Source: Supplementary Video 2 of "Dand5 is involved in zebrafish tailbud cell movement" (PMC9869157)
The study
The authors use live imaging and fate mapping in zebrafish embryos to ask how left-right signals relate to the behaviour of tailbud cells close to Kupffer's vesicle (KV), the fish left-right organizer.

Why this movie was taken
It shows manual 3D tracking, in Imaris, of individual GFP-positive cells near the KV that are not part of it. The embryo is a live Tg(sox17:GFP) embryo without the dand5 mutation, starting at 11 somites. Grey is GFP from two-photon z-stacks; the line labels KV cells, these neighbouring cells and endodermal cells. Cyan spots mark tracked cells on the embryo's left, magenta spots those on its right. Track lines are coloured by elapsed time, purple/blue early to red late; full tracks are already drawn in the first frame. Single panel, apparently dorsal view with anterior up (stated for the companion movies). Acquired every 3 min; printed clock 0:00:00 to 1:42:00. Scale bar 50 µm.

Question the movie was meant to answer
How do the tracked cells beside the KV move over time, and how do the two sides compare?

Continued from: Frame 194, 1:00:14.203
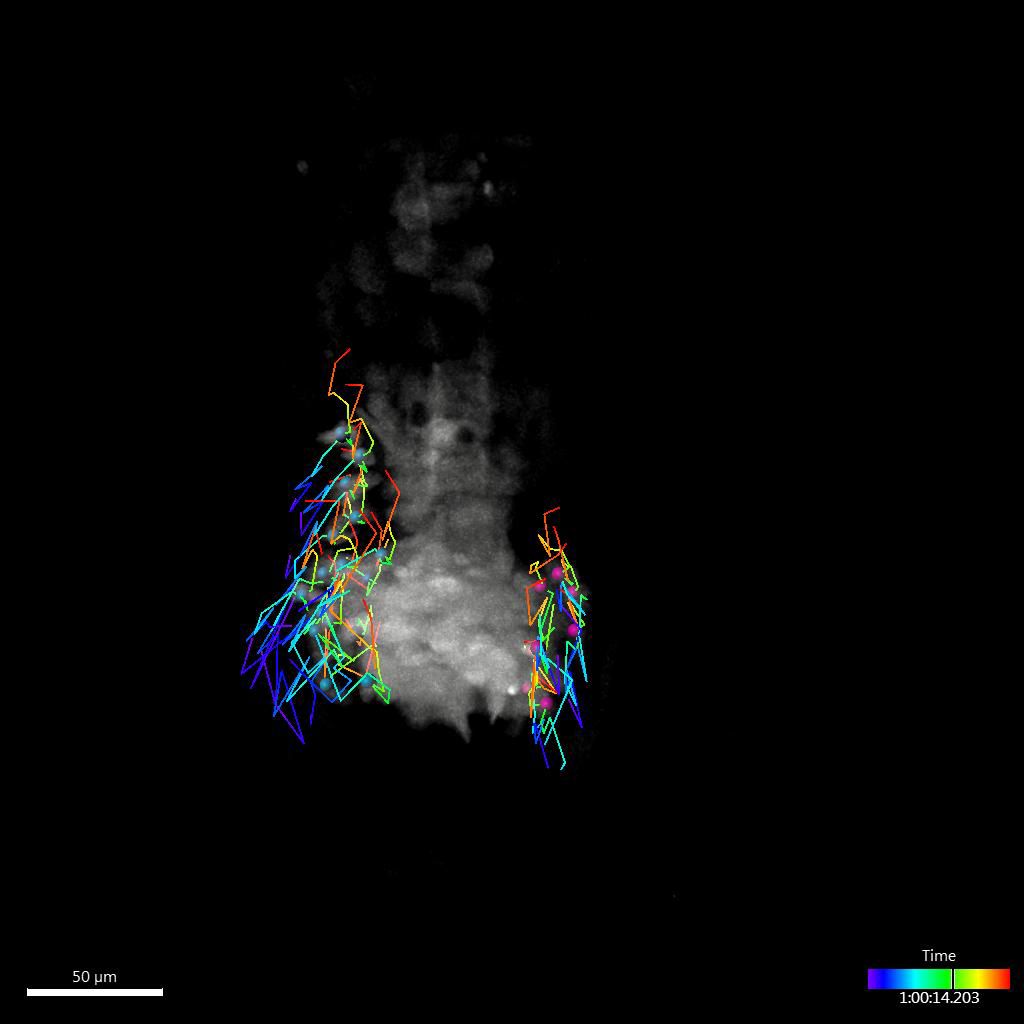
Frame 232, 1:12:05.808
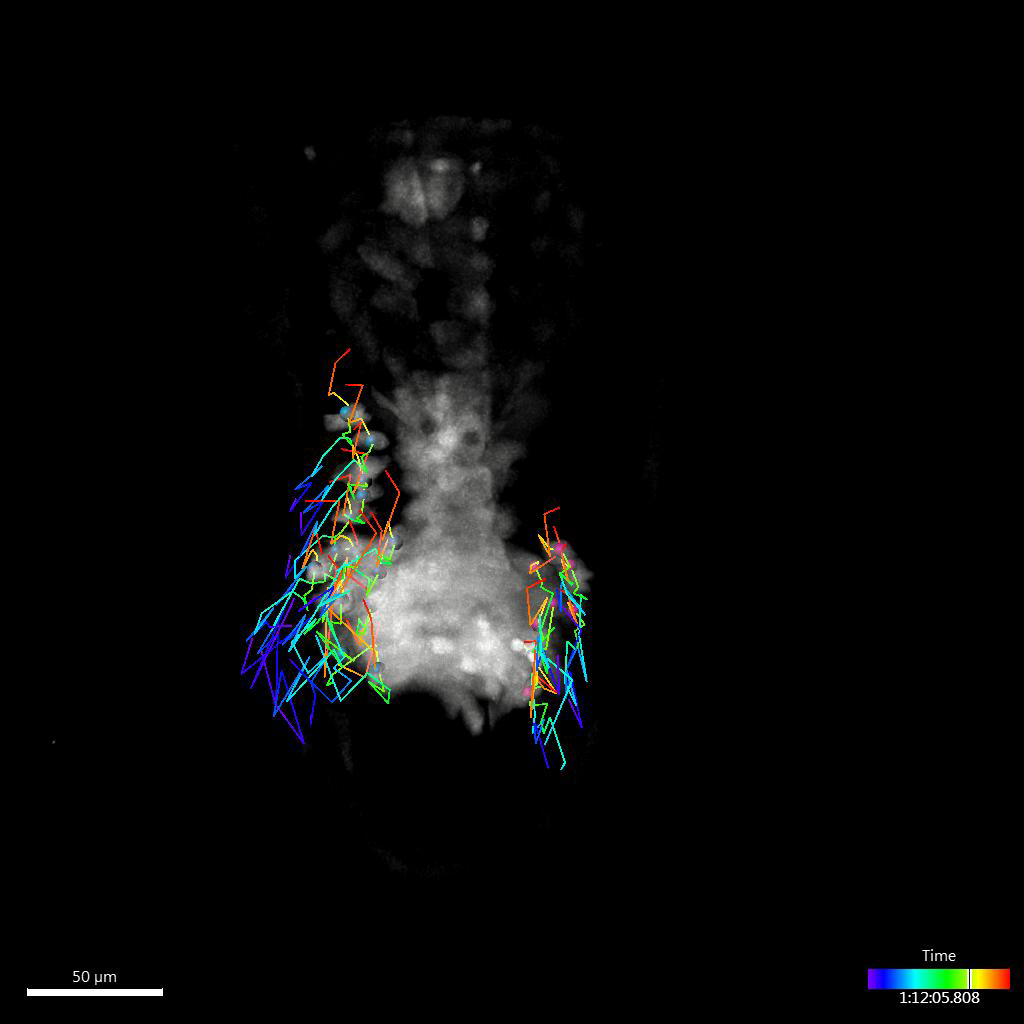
The neighbouring cells on both sides keep gaining ground on midline tissue, steadily through these 12 minutes. The two most anterior left cells advance about 5-8 µm and the leading right cells about 6-9 µm, while the axial vacuoles hold level or slip back 1-5 µm. The foremost left cell, about level with the vacuoles at 1:00, has now passed them, so migration or shear along the axis remains likely. In the companion recording of apparently the same embryo the gain on the vacuole is about 6-7 µm on each side, made because the axis moves tailward faster than the cells do. Tissue farther ahead moves headward by 5-7 µm here, so stretching may carry some of this advance.

The leading left cells lie much nearer the head than the right ones, but their starting positions account for much of that lead; speed is similar here. The left cells shift just 2-4 µm inward, as does a detached left speck, so active convergence remains unproven.

Several left cells look rounded and separate from the axis, compatible with loose, motile cells. The KV stays coherent, and finger-like projections persist at its rear in both views, making real cell extensions more plausible. Widespread brightening and partly buried tracking spots suggest a depth or display change, so they indicate neither *sox17* induction nor cell loss.

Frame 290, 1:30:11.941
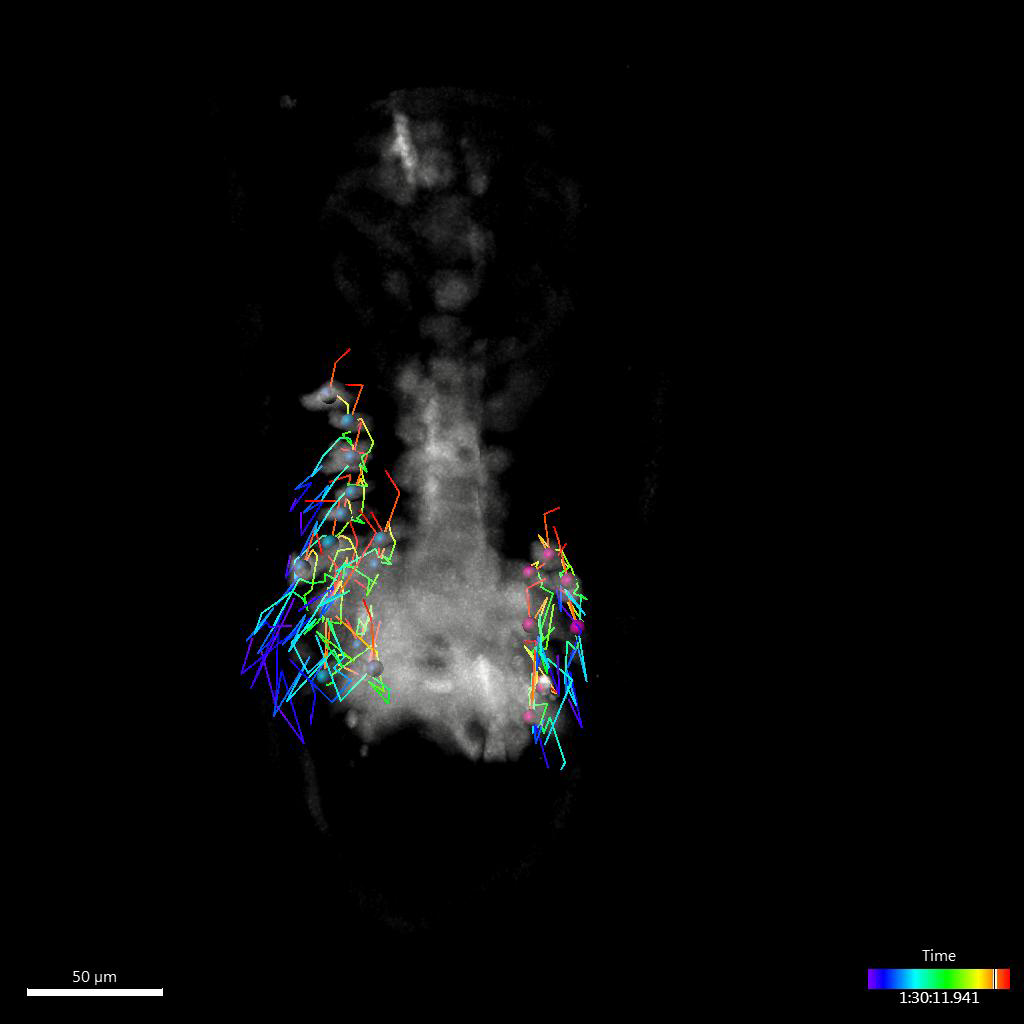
The neighbouring cells on both sides keep gaining on the midline, a little more on the left. The two foremost left cells advance about 6-8 µm, mostly in the first 12 minutes, while the axial vacuole slides back about 6 µm overall. The leading right cell also advances at first, but ends about 2 µm behind its start; posterior right cells retreat further. In the companion recording of apparently the same embryo, the leaders gain about 11 µm on the vacuole on the left and 8 µm on the right.

The abrupt last six minutes exaggerate the stretch. The whole image enlarges by about 5-7%, so the KV drops about 15 µm while tissue far ahead moves a similar distance headward and left cells move up to 9 µm outward. That pattern neither shows sudden axis elongation nor argues against convergence, and the small extra left gain in one embryo does not establish side-specific migration.

The foremost left cell extends a tapered outward end, compatible with a protrusion. A dark gap persists and travels with the KV, making lumen more plausible. Small, very bright GFP-positive bodies appear behind the KV's left rear edge around 1:18-1:24; they may be fragments shed by GFP-positive cells, but nothing here reports cell death. About twelve tracked left cells are now visible.

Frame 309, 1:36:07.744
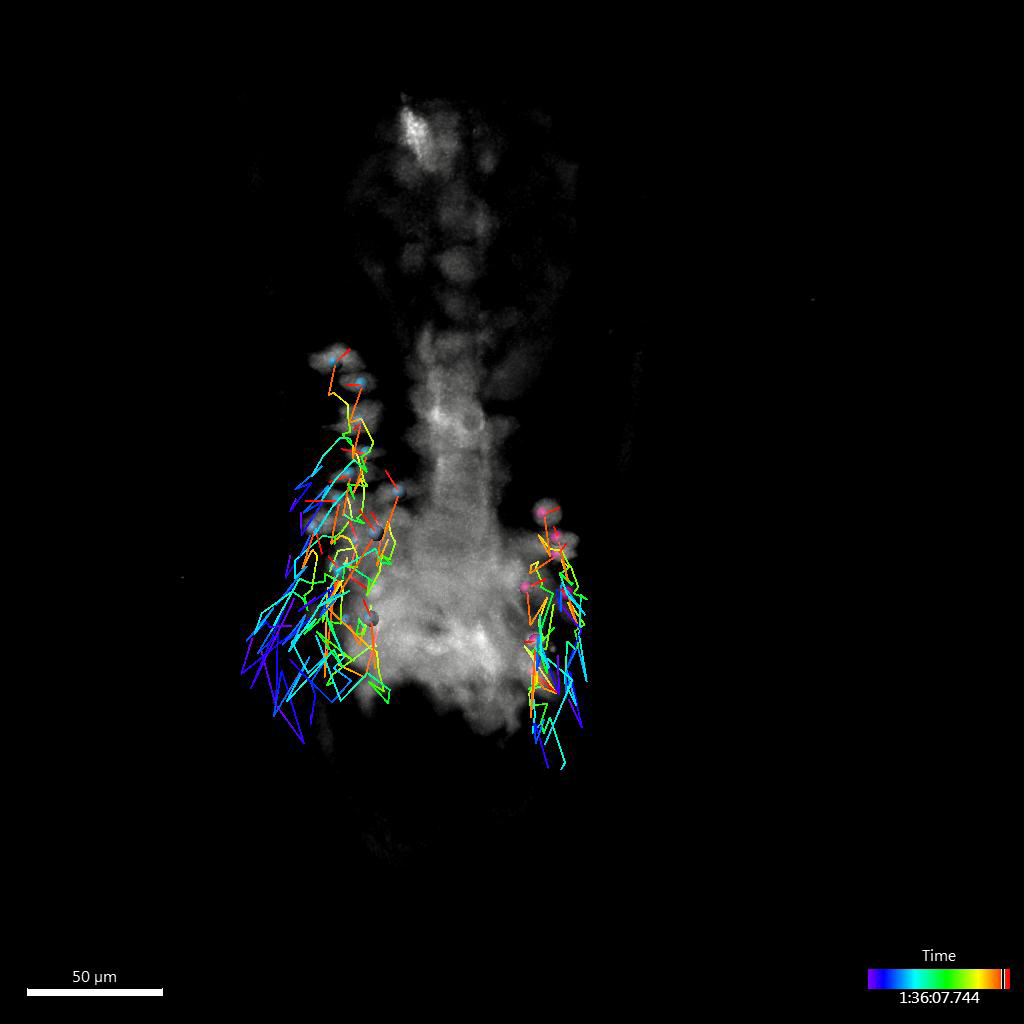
The neighbouring cells make only a small further gain on the axis, although the view suggests a strong headward swing. The KV's dark gap and bright cells advance about 9 µm in six minutes, most followed left cells 13-19 µm, right cells 13-16 µm and the axial vacuole about 12 µm. The whole image also shrinks by about 3-7%, and the faint tail outline shifts forward and inward, by as much as 25-30 µm at its rear. In the companion recording of apparently the same embryo there is no such swing: the KV and vacuole continue tailward, the vacuole by about 6 µm, and the leading cells follow more slowly.

Against the vacuole the leading cells gain just 1-4 µm here, and about 4 µm on the left and 1 µm on the right in the companion view. The left leader therefore keeps its greater lead: it lies roughly 55 µm ahead of the right leader, as it did six minutes ago or slightly more. Convergence remains small, about 2-6 µm in most cells, much of it attributable to shrinkage.

The foremost right cell now stands apart as a rounded cell, while the left cells remain strung along the axis and their leader is broad with tapered ends. These shapes fit loosely attached, possibly motile cells. The KV stays coherent, and its smaller gap does not by itself show lumen closure.

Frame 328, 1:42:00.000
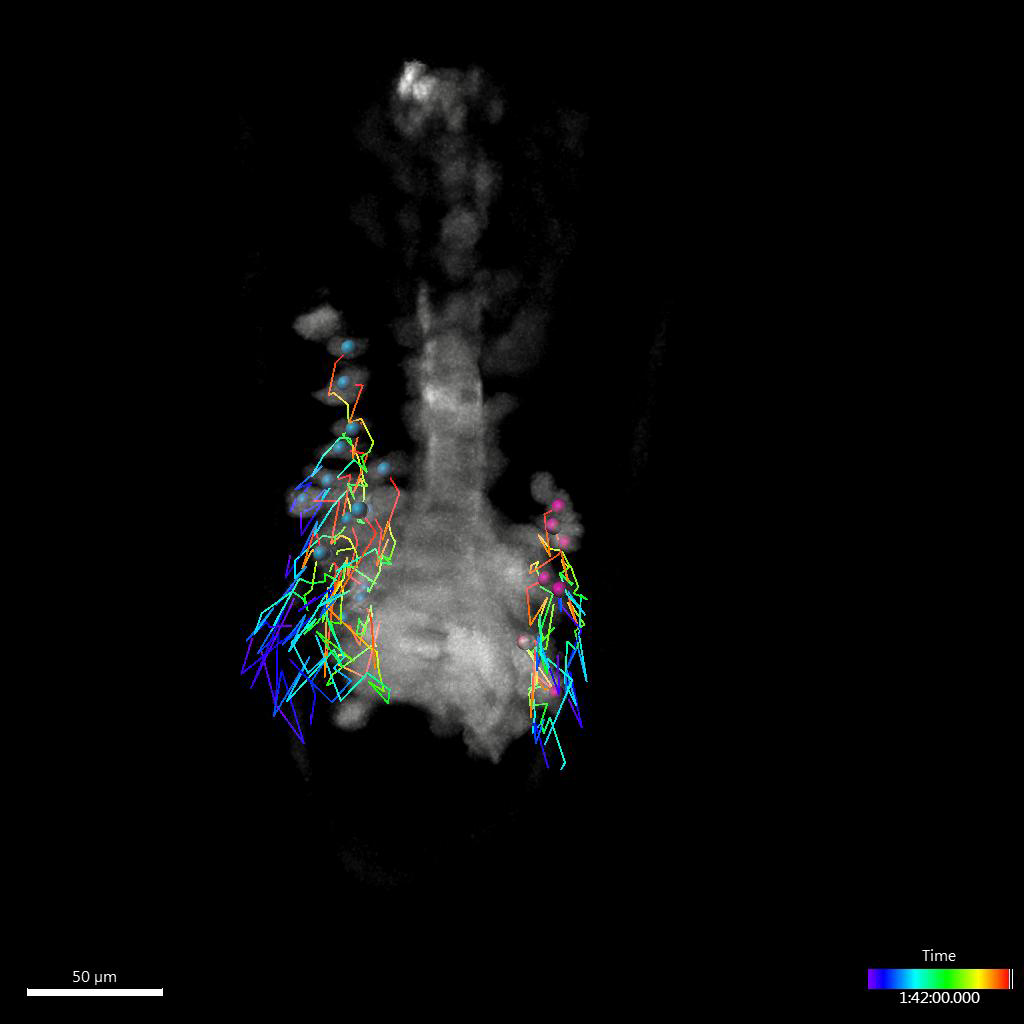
The neighbouring cells finish well ahead of the KV on both sides, but this last step adds little to that. The whole image enlarges by about 10% in both length and width, so most of the spreading is a change of view: far-anterior tissue moves headward 13-15 µm and the axial vacuole about 8 µm, while the KV's gap slips back about 3 µm and its rear tip about 6 µm. Elongation alone would not widen the tissue as well, so any growth in these six minutes is small.

Most followed left cells near the KV advance 8-10 µm and move 4-6 µm outward, and right cells advance about 3-5 µm, with some posterior ones holding still. Enlargement accounts for the outward movement and probably for much of the advance. Once it is allowed for, the foremost cells gain only about 1-3 µm on the vacuole on either side, with no extra left gain.

On both sides an unmarked cell now leads. Shape suggests these are the former leaders, with their spots possibly on followers, so the final track steps are doubtful. The movie ends with bilateral headward displacement relative to the KV, reaching further forward on the left, partly because of starting position. The KV remains coherent, and a rounded GFP-positive cell now lies just behind its left rear edge.

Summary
Kupffer's vesicle (KV) is the fish left-right organizer; in other work its ciliary flow lowers *dand5* on the left (PMC8047213). The movie shows neither flow nor *dand5*, only the behaviour of GFP-positive neighbours while the tail extends. It contains 18 image volumes about 6 min apart. Until 0:42 and again from 1:24, the whole image enlarges or shrinks by roughly 5-15% between volumes, probably through depth or viewing distance, so the 8-20 µm swings of KV and neighbours are mostly not tissue movement. A companion recording of apparently the same embryo lacks these jumps (Supplementary Video 1) and shows a steady process. From about 0:12, the neighbours on both sides stay almost in place while the axial tissue retreats about 70 µm by 1:36, and the KV and tail end move tailward with it. The KV looks stationary here only because this view follows it. Headward displacement of the neighbours is therefore relative, through migration, shear or both. Between about 0:48 and 1:00 a large axial cavity ahead of the KV closes. Leading left cells become a loose string beside the axis, while most right cells remain close to the KV. The initially rounded KV becomes broader and irregular at its rear, but remains a coherent GFP-positive mass.

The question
The movie answers partly. Neighbours on both sides move headward relative to KV and axis. In this view, comparing 0:00 with 1:12, the leaders advance about 32 µm on the left and 19 µm on the right; the larger values at 1:42 include a 10% enlargement and doubtful last track steps. In the companion view from 0:12 to 1:36, the leaders gain about 60 µm on an axial vacuole on the left and 47 µm on the right, or roughly 0.7 and 0.6 µm/min. The left leader's lead over the right grows from about 43 to 56 µm, so most of it was already present at 0:12. The leaders on the two sides also draw about 17 µm closer together, nearly two thirds of it by 0:42; which side moves more depends on the midline landmark chosen, and roll is not excluded. Fewer right cells are tracked. One embryo cannot link the difference to *dand5*, and the companion *dand5*-mutant movie, about 40 min of confocal imaging, is not a matched control.

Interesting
1. Leading left cells form a string, with rounded or tapered members (1:12, 1:42). They almost hold their place while the axis slides tailward, so they may crawl headward or be anchored to slower lateral tissue. The arrangement is clear; active migration is only moderately likely. Membrane and actin labelling, with tracks corrected against neighbouring somites and notochord, would test this.

2. The KV changes from a smooth disc (0:00) to a mass with rear projections (1:00-1:42), seen in both views, with a rounded GFP-positive cell near its left rear edge at the end. In other embryos the KV collapses around 14 somites and its cells undergo epithelial-to-mesenchymal transition and disperse (PMC12211557), close to the stage probably reached here. Early loosening is therefore plausible, though unproven. Junction and lumen markers, plus photoconversion of single KV cells, could show whether cells leave.

3. A sharply bordered, cross-banded axial rod stands out ahead of the KV by 1:42. It could be midline tissue becoming ordered as it elongates, possibly notochord or nearby endoderm. Two axial vacuoles draw together from about 25 to 14 µm apart between 0:12 and 0:42 in the companion view, which fits axial narrowing but also roll. The rod's identity is uncertain. Notochord and endoderm markers, with optical sections at matched depth, would distinguish these.

